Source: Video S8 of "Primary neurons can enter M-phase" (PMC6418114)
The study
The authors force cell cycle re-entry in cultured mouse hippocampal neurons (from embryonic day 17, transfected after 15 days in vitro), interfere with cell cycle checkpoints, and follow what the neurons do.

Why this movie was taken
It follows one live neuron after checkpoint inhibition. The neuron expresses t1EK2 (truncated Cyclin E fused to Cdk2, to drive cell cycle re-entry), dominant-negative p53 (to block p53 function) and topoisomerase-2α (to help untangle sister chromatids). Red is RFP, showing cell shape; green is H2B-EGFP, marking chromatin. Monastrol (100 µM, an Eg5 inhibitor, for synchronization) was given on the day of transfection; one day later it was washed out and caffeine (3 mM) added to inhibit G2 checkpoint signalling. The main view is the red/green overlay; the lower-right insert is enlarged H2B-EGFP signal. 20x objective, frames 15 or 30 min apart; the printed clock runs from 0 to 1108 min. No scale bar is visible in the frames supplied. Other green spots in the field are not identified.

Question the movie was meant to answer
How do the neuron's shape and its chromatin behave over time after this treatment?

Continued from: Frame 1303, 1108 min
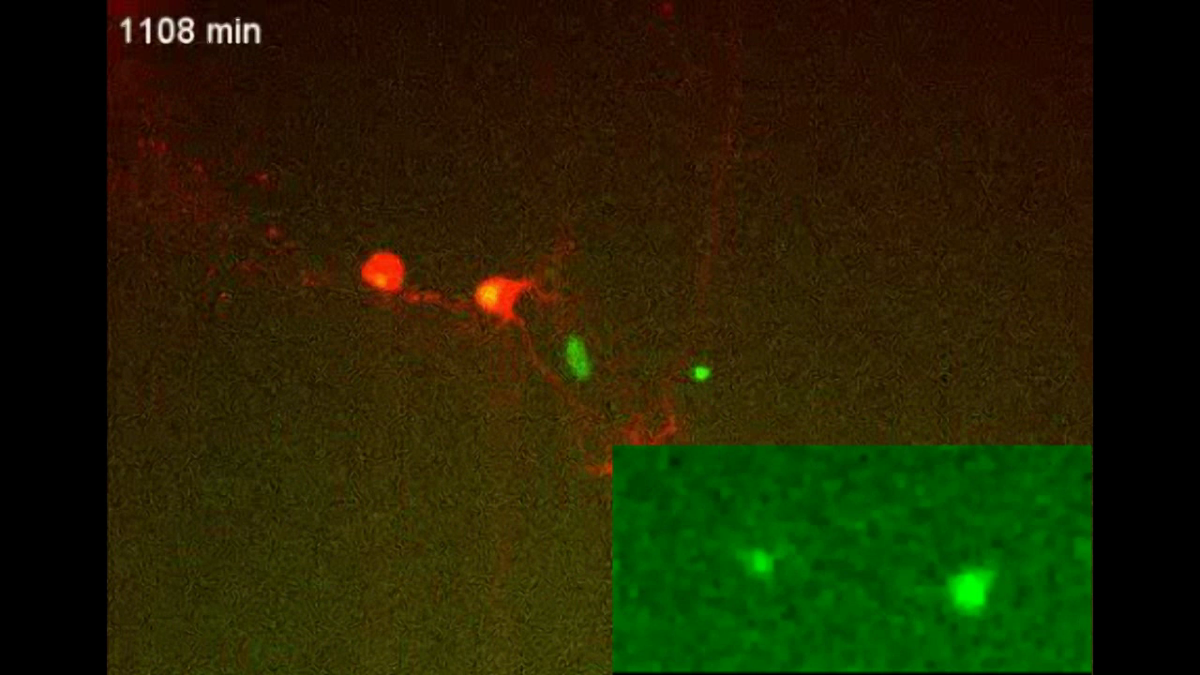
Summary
T1EK2 supplies Cyclin E-Cdk2 activity, while dominant-negative p53 and caffeine weaken the brakes that would hold a re-entered neuron in arrest. Topoisomerase-2α should help sister chromatids separate, and monastrol washout frees Eg5 for spindle assembly. At 0 min the neuron has one round, even H2B-EGFP nucleus and several neurites. Between 60 and 120 min its chromatin condenses and scatters into three clumps as some neurites withdraw. By 148 min these have become two compact sets, which move apart until 178 min and then pause. The elongated soma pinches between them at 208–223 min, and their gap more than doubles between 208 and 253 min as the trailing chromatin clears the neck. One set travels on into the former long neurite, stopping near 343 min, and a second cell body forms around it; meanwhile the other half regains its far-side process. The two then draw about a fifth closer between 688 and 1108 min, with one brief reversal. From about 928 min the slender half loses its strand and rounds up around small, compact chromatin, while the other keeps processes and broader chromatin. Both persist to 1108 min.

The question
The movie answers this partly. The order of events is clear: chromatin condenses (60–120 min), forms two sets that begin to separate (133–178 min), and the soma constricts between them (208–223 min) without rounding up first, as the sets make their fastest move apart. The 223 and 568 min frames show the change from a pinched soma to two chromatin-containing bodies. This supports a mitosis-like division over apoptotic fragmentation; in the study's Video S5, a neuron that dies after entering M phase instead breaks up its neurites and keeps several bright chromatin clumps together in one soma. Completion is not shown: a thin RFP link fades and returns and may still be traceable at 1108 min. The sets stay unequal, and the slender half's rounding (1003 and 1108 min) leaves its health doubtful. One neuron without a matched control cannot show which treatment component was responsible.

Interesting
First, the slender half's H2B-EGFP signal is mostly a third to a half of its partner's, from 148 min to the last hours. It may have inherited too few chromosomes, or part of its chromatin may lie out of focus. The asymmetry is clear, its cause uncertain. Integrated H2B intensity from z-stacks and centromere FISH on both halves would distinguish these.

Second, chromatin keeps travelling along the former neurite until about 343 min, well after furrowing. In fly photoreceptor neurons forced through mitosis, kinesin moves one daughter nucleus into the axon, though those cells fail cytokinesis [PMC3510051]. The movement here is clear, the mechanism a guess. Imaging tubulin and a nuclear envelope marker, with acute kinesin-1, dynein or myosin II inhibition after furrowing, would test it.

Third, the bridge seems to last for hours. Lagging chromatin and high bridge tension can each delay abscission, although loss of ATM signalling, which caffeine should reduce, speeds it in cancer cells [PMC8699595]. The 223 min streak and the long separation make both triggers plausible, but neither was tested. Aurora B, CHMP4B and photoactivated GFP imaging would show whether the bridge is open and held. Caspase and membrane-integrity reporters would show whether the slender half's late rounding is early death.

